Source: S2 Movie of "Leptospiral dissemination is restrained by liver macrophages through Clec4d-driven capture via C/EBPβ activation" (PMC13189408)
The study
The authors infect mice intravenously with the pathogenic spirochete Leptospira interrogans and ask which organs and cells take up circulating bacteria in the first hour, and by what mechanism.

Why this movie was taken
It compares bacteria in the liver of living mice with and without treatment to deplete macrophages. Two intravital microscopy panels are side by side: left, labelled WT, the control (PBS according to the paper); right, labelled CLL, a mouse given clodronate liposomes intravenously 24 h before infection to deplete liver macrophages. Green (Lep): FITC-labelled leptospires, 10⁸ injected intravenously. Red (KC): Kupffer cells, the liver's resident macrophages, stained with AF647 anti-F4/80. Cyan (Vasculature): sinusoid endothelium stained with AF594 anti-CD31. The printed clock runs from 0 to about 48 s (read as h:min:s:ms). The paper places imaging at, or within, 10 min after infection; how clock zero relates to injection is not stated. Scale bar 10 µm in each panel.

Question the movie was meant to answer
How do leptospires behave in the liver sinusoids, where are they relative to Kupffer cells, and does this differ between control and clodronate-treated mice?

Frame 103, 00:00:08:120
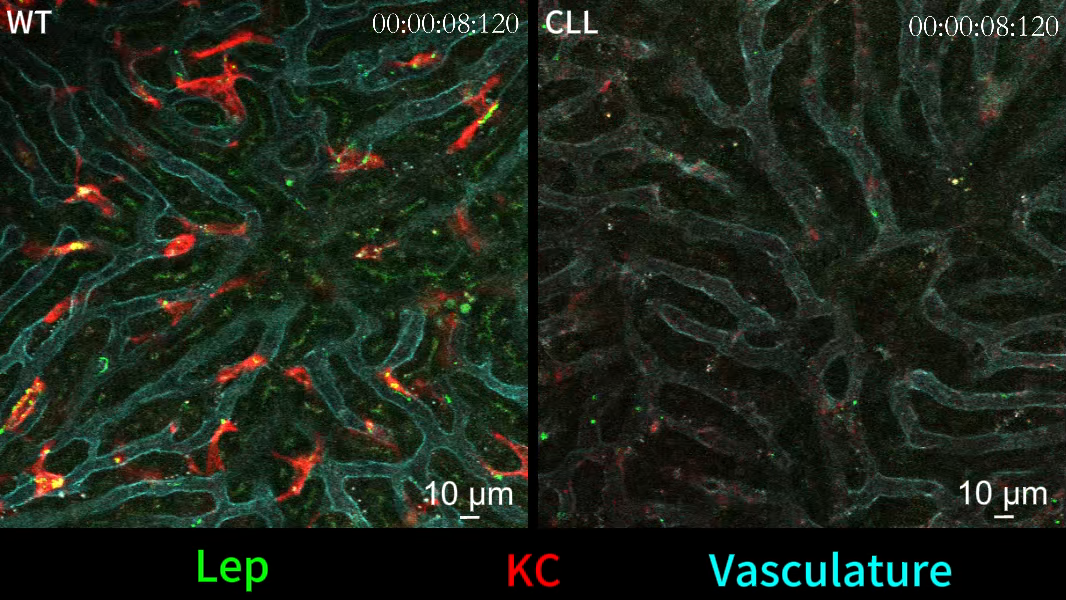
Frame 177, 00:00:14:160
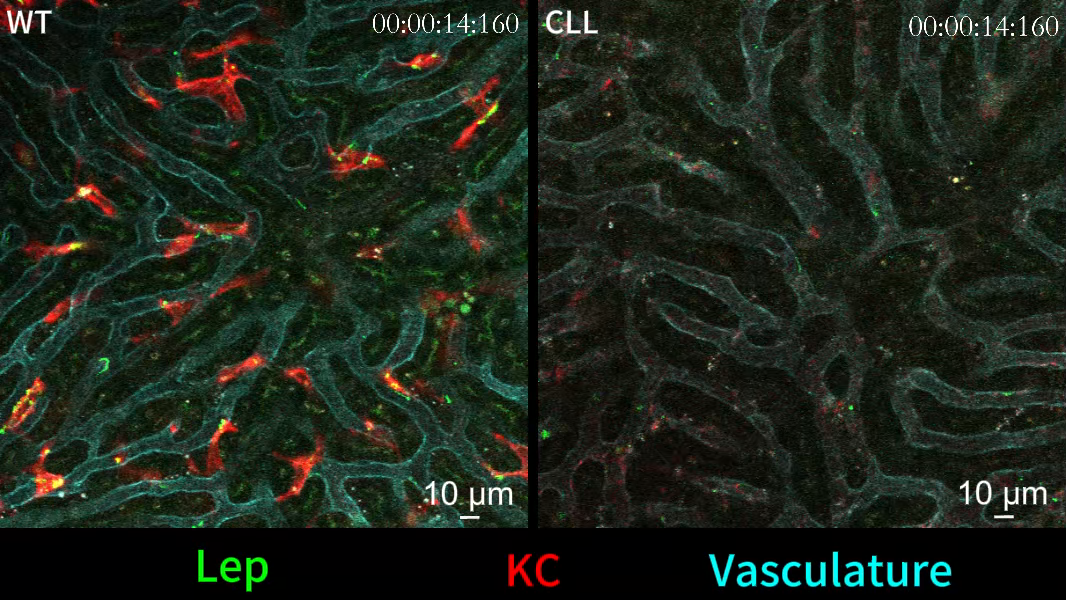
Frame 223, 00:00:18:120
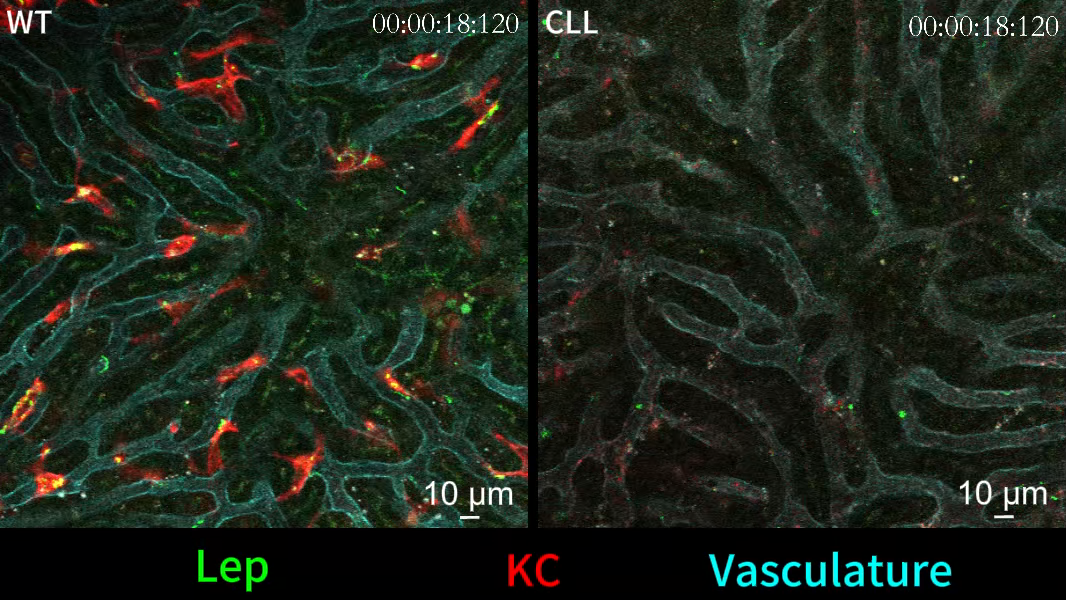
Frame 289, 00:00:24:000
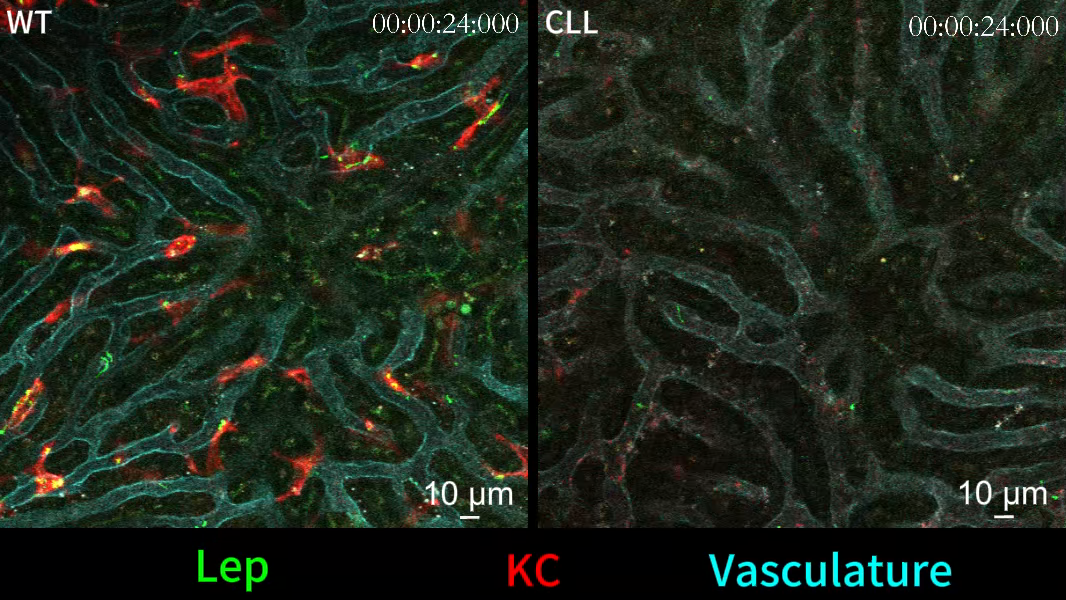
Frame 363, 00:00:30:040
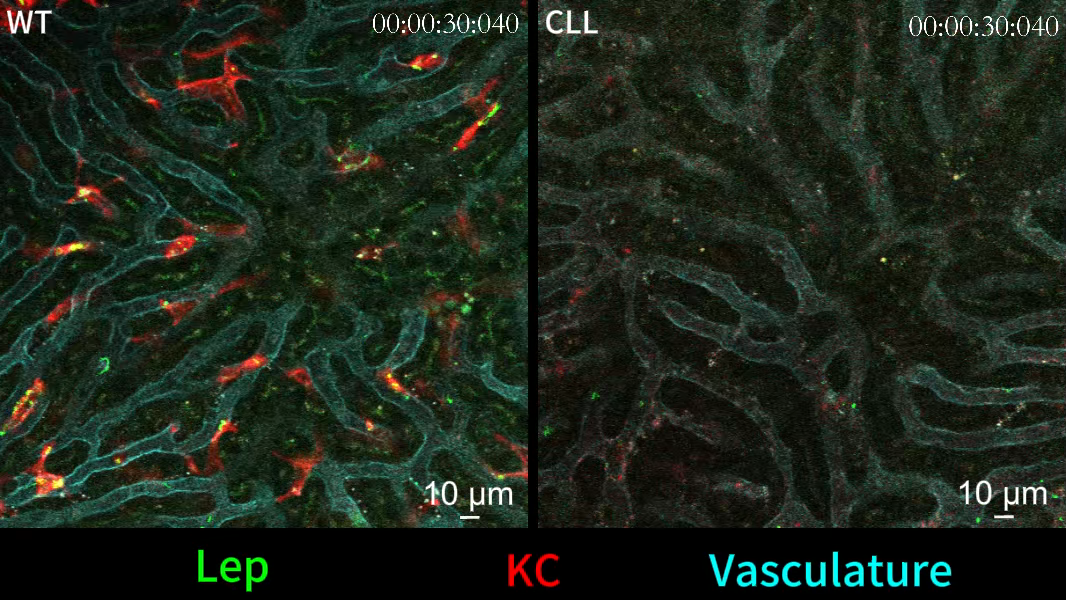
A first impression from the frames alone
A leptospire arrest site is apparently occupied twice without a macrophage. Seen: FITC signal settles here at about 4 s and stays within a few micrometres until about 22 s, then fades as the plane drifts. At about 47-48 s FITC signal is again at nearly the same spot, in the last distinct scans, shortly after a bright bacterium was seen elsewhere in the field. Inference: the endothelium may have a discrete sticky or low-shear site at this junction that catches successive bacteria, or the first bacterium was held throughout and only left and re-entered focus. Either reading gives retention without an evident Kupffer cell. The notes describe the first hold but not the match in position at the end.

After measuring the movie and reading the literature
Leptospire held on a sinusoid wall, signal returns
In one mouse liver largely cleared of macrophages, one spirochete settled on a blood-channel wall for about 15-20 seconds some 13-15 µm from the nearest visible macrophage stain, and green signal came back within about 6 µm of that place some 20 seconds later, but the tissue had drifted in depth and nothing shows that the spot is specially sticky or that a second bacterium was caught.

What cannot be tested comes first: there is no z-stack, no flow measurement and no visible second arrival, so whether one or two bacteria are involved stays open. The evidence is one hold and one later signal, at one site in one treated mouse.

The hold stands. A green bacterium appears at the lower end of the long sinusoid at about 4 s, moves roughly 6-7 µm up the wall, then stays within a pixel or two until about 20 s, far above what equal windows elsewhere give in the same scans. It lands, shifts and holds.

The stated distance is wrong. F4/80 stain remains in the same vessel 14-15 µm away, or 13 µm with a lenient threshold; 30 µm fits a fragment in the next sinusoid. The bacterium moved toward the nearer fragment without overlapping it. A macrophage process outside the plane is untested.

The return is real and starts near 43.5-44 s, not 47 s. Registered to CD31 it lies 3-5.5 µm from the rest point and, by one estimate, close to the first landing point. The plane has meanwhile moved steadily away (likeness 0.44 by 46.5 s), so the two signals come from different optical sections. A stationary bacterium that fades with drift should not reappear as drift continues. That favours a different bacterium, but two measurements go against it: a faint residue persists at the spot during the gap, and only about 1-4% of vessel area lies within 3-6 µm of any held site, so coincidence is not cheap. I put a different bacterium by coincidence at 45%, the same one at 35%, and a sticky site at about one in ten.

Holding away from visible F4/80 is not special to this spot. Automatic tracks show it in 12 of 58 holds in S1 and 37 of 103 in the control panel. In the treated panel the count depends on threshold, 23 of 24 tracks or 8 of 17 merged sites, so I draw no rate from it.

The paper counts this class without explaining it: "Others" in Fig 2I, and leptospires remaining after depletion in Fig 3L. The nearest paper opened shows Borrelia dragging, stopping and adhering to vessel walls in living mice, mostly at endothelial junctions. What is left as new is a single example of such a hold for Leptospira in a liver sinusoid. Its cause, and any repeat capture, are untested.

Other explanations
(1) The same bacterium stayed throughout, slid or changed depth, and came back into view (about 35%). For: it was already mobile along the wall; a faint residue persists at the spot through the gap; other held objects drop below threshold and return. Against: if stationary it should have been brighter at 25-43 s than at 44-48 s given monotonic drift; flicker did not follow likeness to the early plane (Spearman 0.07, p=0.77; low power, so weak either way).
(2) A discrete sticky or low-shear site catching successive bacteria (about 12%). For: branch point; late signal registers near the first landing point; chance match is only moderately likely. Against: n = 1 return, no arrival seen, different optical section, no flow data, no verified repeat elsewhere.
(3) Retention by an unseen or residual macrophage process (about 5% as the cause of both events; not excluded as a contributor to the hold). For: a fragment lies 13-15 µm away in that vessel and the bacterium moved toward it; lenient thresholding brings 9 of 17 held sites in this panel to within 10 µm of some F4/80. Against: no overlap at the rest point.
(4) Autofluorescence or compression artefact (about 3%). Against: green-dominant colour (red/green 0.32 during the hold; frame 571) in separate scans. For: a yellow spot sits beside the late signal.

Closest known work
Nearest, PMC2408724 (opened): Borrelia burgdorferi in mouse skin vessels by intravital microscopy shows tethering, dragging with stops, and stationary adhesion (at least 20 s), most commonly at endothelial junctions. Same: a spirochete moves along then holds on a PECAM-1-stained wall. Differs: other spirochete, skin venules, 3D evidence, thousands of events. Left as new here: one example of this kind for Leptospira in a liver sinusoid; repeat capture at one site is not established.
PMC12867331 (opened): Leptospira strains associate with endothelial cells in vitro; liver burden at 1 h after 10⁸ i.v. Bulk qPCR, no live imaging.
PMC9354625 (opened): a VE-cadherin-binding leptospiral adhesin raises burdens in liver and other organs at 1 h. Bulk.
PMC13722319 (opened): review; its reference list includes Lee 2010 (Borrelia and Kupffer cells) and Wang 2023 (liver macrophages and sinusoidal endothelium in vaccine-elicited capture), neither opened.
PMC10964407 (abstract listing only): phage elimination by liver sinusoidal cells.
PMC2542414 and PMC9166660 (abstract listing only): Borrelia vascular tethering.
These searches found no other paper showing leptospires held in liver sinusoids away from macrophages.

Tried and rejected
Repeated frames: one frame per true scan was used. First registration attempt ran out of memory, redone in a check. Focus fluctuation as cause of the flicker: no correlation, low power. Bleaching as a general cause of the fade: (405,852) kept about 100-125 to the end although (434,545) faded, so bleaching is not excluded at this site. Revisits after more than 5 s within 3 µm: 3 in treated (all one object near (480,501)), 30 in control, 23 in S1; I read these mainly as tracker breaks or loaded Kupffer sites (not checked one by one), and the target's late signal was too brief to qualify, so they neither support nor refute repeat capture. The 23 of 24 count is not used as evidence of macrophage-free holding because it falls to 8 of 17 sites with a lenient stain threshold. Distances above 80 µm in a check depend on a noisy threshold and are dropped. My first statement that a near-coincidence was unremarkable was too strong and is withdrawn.

